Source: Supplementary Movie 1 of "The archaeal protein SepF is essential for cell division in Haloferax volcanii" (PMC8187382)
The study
The authors examine a protein of the salt-loving archaeon H. volcanii that resembles bacterial SepF, a protein that in some bacteria attaches the tubulin homolog FtsZ to the membrane. They use fluorescent tags, depletion and overexpression to ask what it does in this archaeon, which has two FtsZ proteins.

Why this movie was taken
It follows tagged SepF over time in living, growing cells. The cells are the laboratory wild-type strain H26, which keeps its own untagged SepF and also carries SepF with GFP at its C-terminus. Green is SepF-GFP; the grey image is transmitted light, in which cells look dark. Cells grow on an agarose pad containing nutrients, in a microscope chamber at 45 °C. There is a single panel, starting with two separate cells. One image was taken every 30 min; the printed clock runs from 00:00 to 15:00 h over 31 frames. Scale bar 4 µm.

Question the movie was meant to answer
Where is SepF-GFP in the cells, and does its position or shape change as the cells grow and over successive generations?

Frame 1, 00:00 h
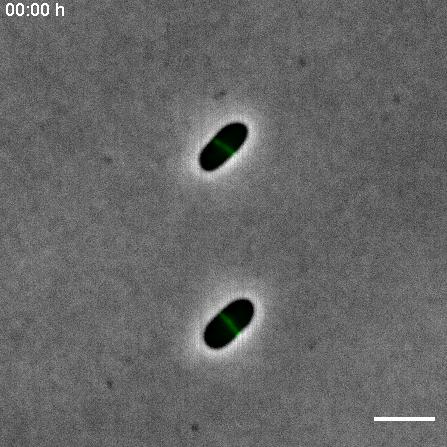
Haloferax volcanii is a salt-loving archaeon that divides by pinching in at mid-cell. It has no peptidoglycan wall, only a glycoprotein S-layer over its membrane. From other work, its two tubulin homologs, FtsZ1 and FtsZ2, both assemble at the division site and have different roles there. FtsZ does not bind membrane by itself. Some bacteria anchor it through FtsA or SepF, and archaea generally lack FtsA, so SepF is a plausible anchor here. The movie follows where SepF-GFP sits as cells elongate, divide and pass their division machinery on to daughters. Because native untagged SepF is also present, the tag reports location but does not test whether SepF is needed.

At the start, both cells are smooth rods about 4 µm long, and each has already gathered SepF-GFP into one narrow band across its middle, with little signal elsewhere. The band spans the full cell width, as expected for a membrane-associated ring seen from the side, though this view alone cannot exclude a disc. Neither cell outline is indented at the band, so SepF has marked mid-cell before any visible constriction. These cells are probably between divisions, with the next division plane already chosen. Whether the band narrows with constriction, and how daughters form new ones, remains to be seen.

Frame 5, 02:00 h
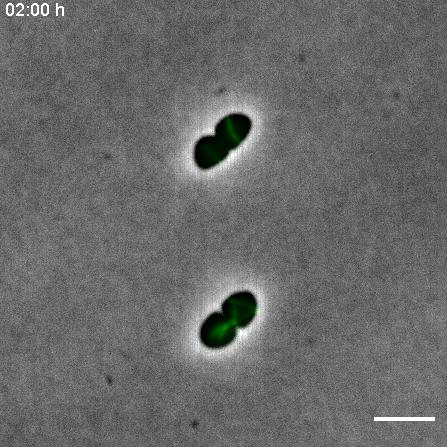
Both cells divide at the plane SepF marked in advance, and their daughters begin placing new SepF almost at once. The mid-cell band stays put for the first half hour, then by 01:00 both envelopes fold inward mainly from one side, and SepF-GFP shortens with the narrowing neck. By 01:30 it has condensed into a bright spot: in the upper cell this lies at the edge opposite the deep notch, so the ring closes off-centre. The early brightening is not packing alone, because the band's summed signal grows by about 60–80% between 00:00 and 01:00, so more SepF-GFP joins the site. Packing into a smaller perimeter probably explains the upper cell's final spot, whose peak rises while the summed signal falls.

By 02:00 the upper cell's old site has emptied and one daughter carries a fresh band across its middle, its sister only a faint one. The lower pair already showed weak daughter signal beside the remaining spot; now a streak runs from the old site into one daughter, roughly at right angles to the previous plane. SepF is probably recycled, though new synthesis could contribute. The daughters still touch, so complete separation is not certain.

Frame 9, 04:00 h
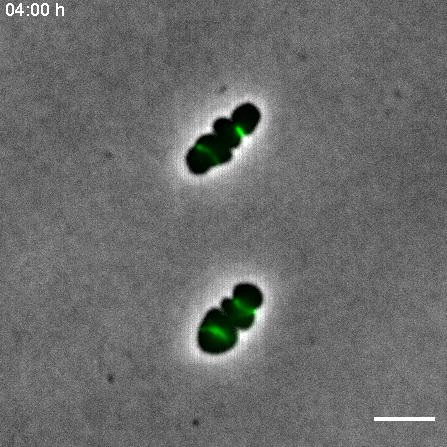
The four daughters enter their second division, repeating the first: SepF marks the plane, the cell grows, then it constricts. In the upper pair, the fainter sister completes its band by 02:30, and both bands hold position while the cells elongate. The sister that placed SepF first also constricts first. Its flank dips by 03:30, and by 04:00 SepF-GFP is a short bright bar at a narrow neck, while the other sister only begins to indent. Assembly thus precedes rapid closure by well over an hour, so closure probably awaits growth or later-arriving division proteins.

In the lower pair, one daughter is notched at its band. Its rounder sister has not settled its plane: the lengthwise streak becomes branched by 03:00–03:30, then a transverse band by 04:00, without indentation. SepF assemblies can therefore reorganise before constriction, perhaps because a broad cell gives weaker positional cues. Ingression is again deeper on one flank, the same side as in the first division.

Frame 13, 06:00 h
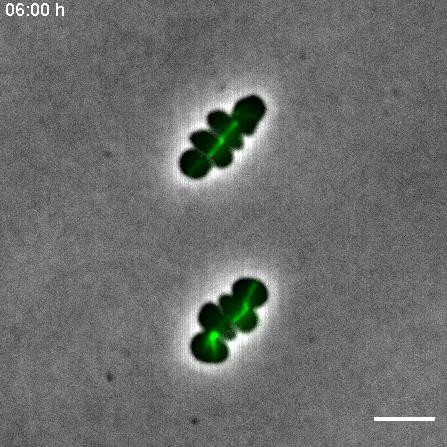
The second round of division finishes at nearly every site, and SepF then turns to mark new planes roughly perpendicular to the old ones. In the upper chain the leading sister's neck empties by 04:30 and the other condenses to a spot, fading by 05:00. By 06:00 SepF-GFP forms a line along the chain through its inner cells. These daughters are now wider across the chain than along it, so a lengthwise band still cuts their long axis. Cell geometry probably sets the plane, and the lengthwise streak I called unsettled may reflect the same rule.

The lower chain shows the handover. The notched daughter closes first, and new streaks run from its old neck into both products. Its rounder sister keeps a full-width band until 05:00, then constricts to a spot within an hour, with a streak already fanning into the end cell. This continuity suggests that some SepF passes directly from the closing ring to the next assembly. Recycling cannot be the whole supply, however: SepF-GFP signal per cell area is now nearly four times that at the start, so fresh synthesis of the tagged copy probably feeds the new assemblies too, provided the display gain is constant.

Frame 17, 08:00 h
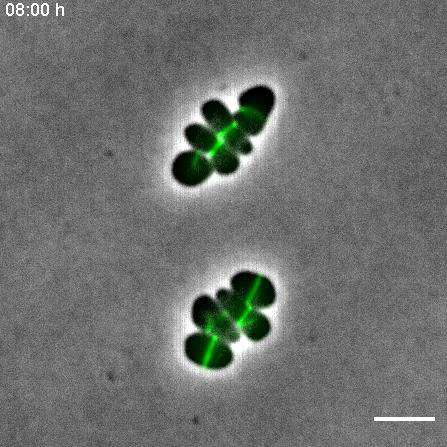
SepF completes most of the third-generation planes, and the cells then grow along axes at right angles to them. In the lower chain, the spot left at the last neck gives way by 06:30 to a band spanning the end cell. It then holds position while that cell widens, so the handover is much faster than the wait before ingression. The inner sister shows only weak, patchy SepF-GFP by 08:00, another sign that sisters inherit or recruit it unequally.

In the upper chain, the inner cells lengthen outward on both sides of a brightening SepF line. One end cell, longer along the chain, instead forms a curved band across it, roughly parallel to its previous plane. That favours cell shape over strict 90° alternation. The other end cell is nearly round, and its faint streak shifts toward the old neck and frays into fine strands, probably because roundness gives a weak cue.

No new band shows clear ingression yet.

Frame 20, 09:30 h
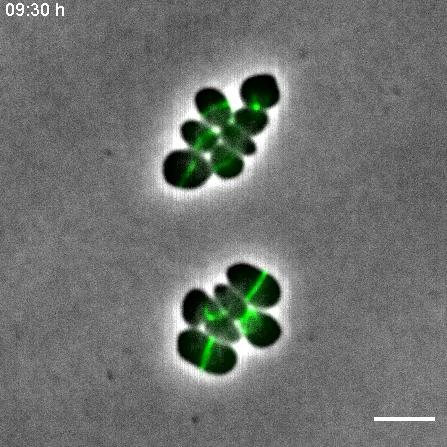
The third division now closes in the upper chain, and SepF moves on within about half an hour. The end cell's curved band straightens across its full width by 08:30, shortens as the envelope pinches at 09:00, and is a bright spot at a thin neck by 09:30. In the inner cells the shared SepF line breaks into condensing sites that fade. By 09:30 two daughters carry new bands roughly parallel to the plane just used, each crossing the daughter's long axis. This strengthens the case for geometry over 90° alternation. The nearly round end cell gathers its frayed strands into a fuller line as it widens, consistent with shape sharpening the cue.

In the lower chain, both end-cell bands stay full width while the cells elongate. Between them, one line thickens, shortens and then fans into its larger daughter, while the inner sister's patches gather into a short arc. Small neighbours keep little SepF, so partitioning is again unequal, though low synthesis could also explain it.

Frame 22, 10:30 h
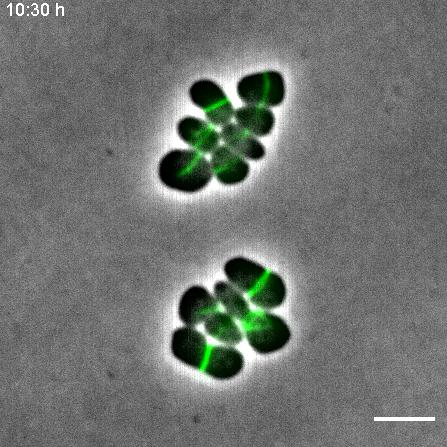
The lower chain's long-standing end-cell bands begin to ingress, while younger division sites close and hand SepF on. In one end cell the envelope notches on the flank facing its neighbours and SepF-GFP shortens with it by 10:30. The other indents more subtly. At least one of these bands was in place by 06:30, so SepF positioning alone does not trigger constriction. Between them, the inner sister's arc condenses to a bright spot by 10:00, then a streak enters the larger product while the smaller keeps weak, diffuse signal. The nearby fan remains broad and unresolved, beside a neck where no gap yet separates the large outer cell from its elongated inner sister.

In the upper chain, the closed neck's spot gives way by 10:00 to a streak running into the end cell. By 10:30 it is a line crossing the cell, which has widened at right angles to it. One inner band sharpens off-centre, so its division will probably be unequal. The round end cell loses the nearly full-width line it had at 09:30, and a partial streak now points from the old neck, so SepF can withdraw from a plane before any ingression.

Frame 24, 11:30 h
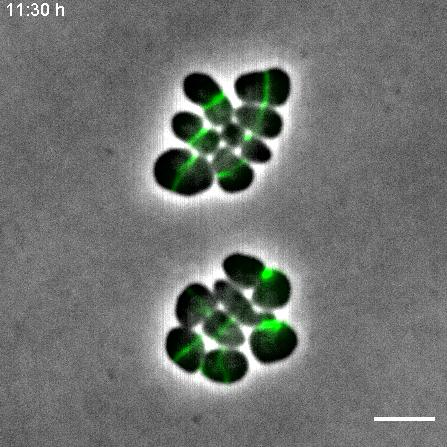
The long-waiting end-cell bands in the lower chain now close quickly, so the wait before ingression, rather than ingression itself, takes most of the time. In one, SepF-GFP packs into a short, thick bar by 11:00; by 11:30 that neck has emptied and both daughters carry new transverse lines, one much fainter. The other follows about half an hour later, closing to a spot at the outer edge, opposite its deeper notch.

The broad fan also resolves: SepF gathers at the edge of its large cell by 11:00, then forms a thick plate by 11:30 as the large cell rounds off. A small knob appears beyond the plate, but it runs without a visible gap into the elongated inner sister, so it is probably that sister's tip rather than a bud. This site probably is the old neck between the two sisters, closing hours after SepF first lined up near it, so a wide, irregular SepF assembly can still precede separation.

In the upper chain, one inner site sharpens into a line and closes to a spot within the hour, while another forms a band at an indenting waist. The round end cell's streak now crosses its full width, so its plane appears chosen, though its earlier line did not last.

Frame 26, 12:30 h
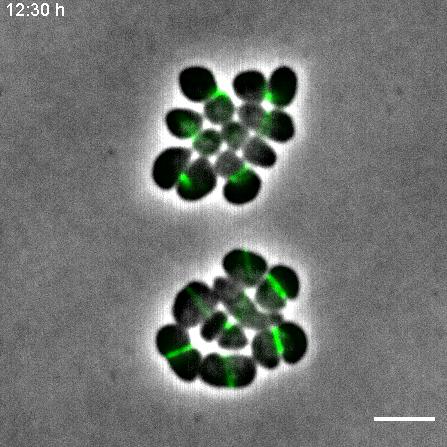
The upper chain closes most of its current division sites together, while the lower chain's newest SepF assemblies reach ingression unusually soon. The formerly unsettled round end cell now divides at its last-formed plane: SepF-GFP sharpens into a line with flanking notches by 12:00 and condenses to a spot by 12:30, so a nearly round cell can still commit. The opposite end cell folds from its outer flank, leaving its spot on the inner side.

In the lower chain, SepF leaves the plate at the large cell's old neck and by 12:00 forms a hooked line, still touching the plate's site but turning across the cell. By 12:30 this is a straight, bright band at a notched waist; a neighbour's bent line follows the same course. These bands ingress within an hour of forming, so my long wait is not a fixed step; inherited SepF and large cell size may shorten it. Overall abundance does not explain it, since SepF-GFP per cell area has fallen by over a third since 10:30, though bleaching could add to that fall. The knob beyond the old neck stays continuous with the elongated inner sister, which supports reading it as that cell's tip.

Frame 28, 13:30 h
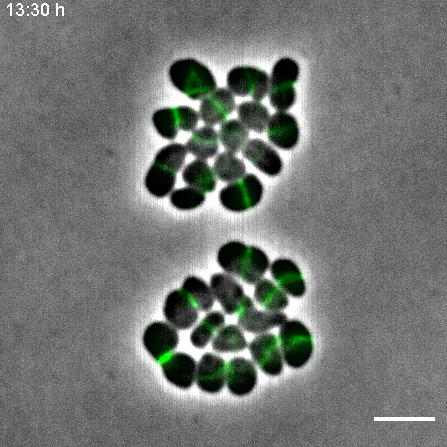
Most sites that were poised at 12:30 now close, and SepF builds the next planes within half an hour. In the lower colony, two notched bands and the dimmer, barely indented one between two end cells condense by 13:00. The dimmer site folds from its outer flank, leaving a wedge of SepF-GFP on the inner side. By 13:30 lines cross several daughters roughly at right angles to the old necks. One bright band lags, shortening to a thick bar only by 13:30, which weakens my idea that more SepF speeds ingression; later-acting partners such as FtsZ2 are probably limiting. Other work finds FtsZ2 more directly involved in constriction than FtsZ1 (PMC8406309).

In the upper colony, one daughter of the formerly round end cell divides again almost immediately: a SepF streak cuts it at 13:00, and by 13:30 a small product lies apart without visible SepF while its sister keeps a patch. Growth to full size is therefore not always required. The broad outer daughter of the earlier off-centre division instead forms a triangular SepF figure, its plane unresolved.

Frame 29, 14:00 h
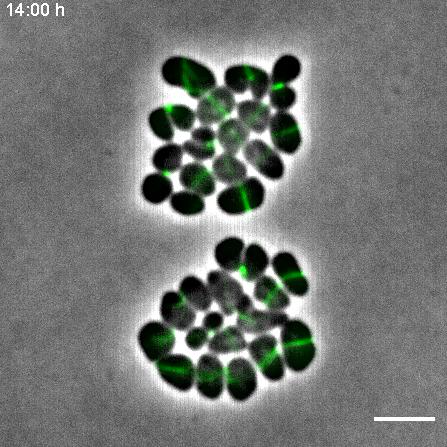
Another group of sites closes almost together, and SepF again leaves spent necks for new planes. In the lower colony, the lagging thick bar empties completely within this half hour. One daughter already carries a line along its length, while the other has only a diffuse patch, so the next assembly matures unequally between sisters. The outermost pair at the top folds from its free flank and packs SepF-GFP into a spot on the inner side. A small interior cell also divides, leaving two tiny round products with a spot between them, more evidence that large size is not required.

In the upper colony, two edge cells pinch from full-width band to spot and another to a short bar. The triangular figure gives way to a streak spanning its cell with a side branch, so SepF is probably consolidating onto one plane. A neighbour's fuzzy patch sharpens into a band as that cell elongates. The broad lowest cell keeps its sharp band without ingression, so SepF placement and constriction remain separable.

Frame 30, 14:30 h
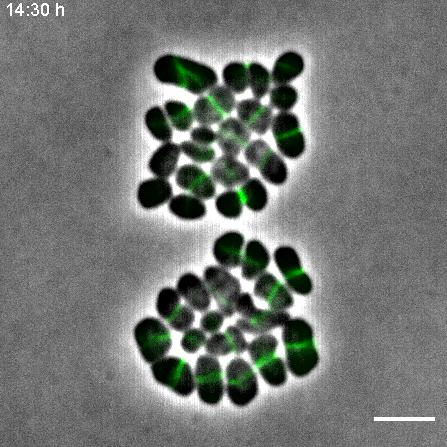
SepF commits to planes in several daughters, and one assembly turns by nearly 80° before any constriction. In the lower colony, the lengthwise line I described in one fresh daughter was not its final plane: within half an hour a sharp band crosses the cell instead. SepF probably disassembled and re-formed, or swung round, as growth made the long axis clearer; the 30 min interval cannot separate these. Its sister's diffuse patch gathers into a streak from the inner edge. Nearby, an interior cell's patch becomes a line at an indented waist. The outermost pair empties its spot, and both daughters carry faint new lines, while the two tiny round products keep only diffuse SepF-GFP.

In the upper colony, the broad lowest cell ends its wait, pinching from full-width band to thick bar within this half hour, again showing that closure is fast once triggered. The formerly triangular figure remains branched as its cell elongates, so my suggested consolidation has not happened.

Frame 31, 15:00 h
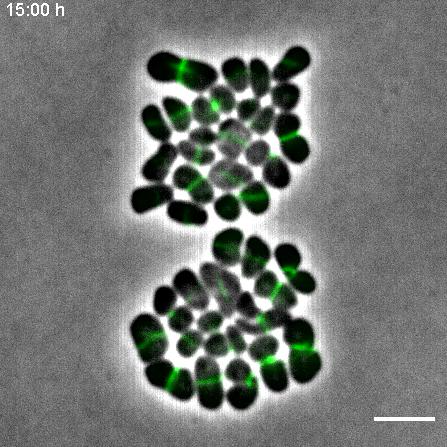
The last interval repeats the whole SepF cycle at different stages across the two colonies. In the upper colony, the branched assembly finally becomes one sharp band at a shallow waist in its elongated cell, so the consolidation I withdrew was only delayed. The thick bar at the lowest site empties, and one daughter already has a line roughly at right angles to it while the other keeps diffuse SepF-GFP.

In the lower colony, the daughter whose band had turned now notches there, while its sister's streak extends into a full-width band: the same order, about half an hour apart. A bent line in a neighbour skips any visible straight stage and closes to a spot at one edge, so a tidy band is not strictly needed.

Over 15 h, SepF-GFP repeatedly marks planes before ingression, narrows with the neck and reappears in daughters. Membrane anchoring of FtsZ probably underlies this, but localisation alone cannot show that SepF is required.

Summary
*Haloferax volcanii* divides by folding its envelope inward at a plane where SepF has already gathered. SepF probably links FtsZ to the membrane there, though FtsZ is not imaged. At 00:00 each of the two cells carries one mid-cell SepF-GFP band without indentation. By 01:00 both constrict, SepF-GFP shortens with the neck and packs into a spot, and by 02:00 daughters are assembling new bands. The second round runs to about 06:00, when SepF-GFP lines lie along the chains because the squat daughters are wider across the chain. Later divisions lose step: some bands wait hours, others ingress within one, but closure usually takes 30–60 min. Some assemblies begin as streaks, fans or a triangle (13:30) and become bands or plates before closure; the triangular one is a single band by 15:00. SepF-GFP per cell area rises about fourfold by 07:00 and then falls to less than half that peak. By 15:00 each founder has produced roughly 25 cells, between four and five doublings, while total cell area has grown only about tenfold, so the average cell has shrunk from about 6 to 2.5 µm².

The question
The movie answers this clearly for location and change. SepF-GFP sits mainly at current or future division planes: full-width bands before constriction (00:00), bars or spots at narrowing necks (01:30, 09:30, 13:30), then streaks and new bands in daughters (02:00, 06:00, 15:00). It repeats this over several generations, often but not always at right angles to the previous plane. It answers only partly how SepF moves: 30 min sampling cannot separate direct transfer from disassembly and resynthesis, the rising signal suggests that new protein contributes, and a side view does not prove a ring. It does not show that SepF chooses the plane: work cited in PMC8178401 suggests that FtsZ1 arrives first in *H. volcanii*, then SepF, which recruits FtsZ2. Nor does it test function, since native SepF is present and FtsZ is unseen; the companion depletion movie does, and there two cells enlarge for 16 h without completing a division.

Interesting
Many cells fold mainly from one flank, often the free outer one, leaving SepF-GFP at the opposite edge (01:30, 12:30, 13:00). Contact or adhesion may resist ingression, although isolated cells also do it. I am confident of the asymmetry, not the cause. Three-dimensional imaging of SepF and FtsZ in confined and free cells would test this.

SepF planes seem to follow cell shape and can be redrawn: one assembly turned by nearly 80° between 14:00 and 14:30. I am moderately sure; the extra SepF copy might itself cause the irregular figures. Moulding cells in microchambers, with SepF tagged at its native locus and imaged every minute, would separate these.

The wait between band and ingression varies from at least 3.5 h (in place by 06:30, ingressing by 10:30) to under 1 h, suggesting a later trigger. Too little SepF is an unlikely reason, because the longest waits span the time of highest SepF-GFP per cell area and some of the shortest (12:00–12:30) come after it has halved. Excess SepF might even delay ingression, as overproduction blocks late division proteins in *Bacillus subtilis* (PMC5717166), although bleaching or a display change could contribute to the measured fall. The variation is clear; the trigger is a guess. Imaging SepF with FtsZ1 and FtsZ2 while tracking cell size and DNA would show which event best predicts ingression.

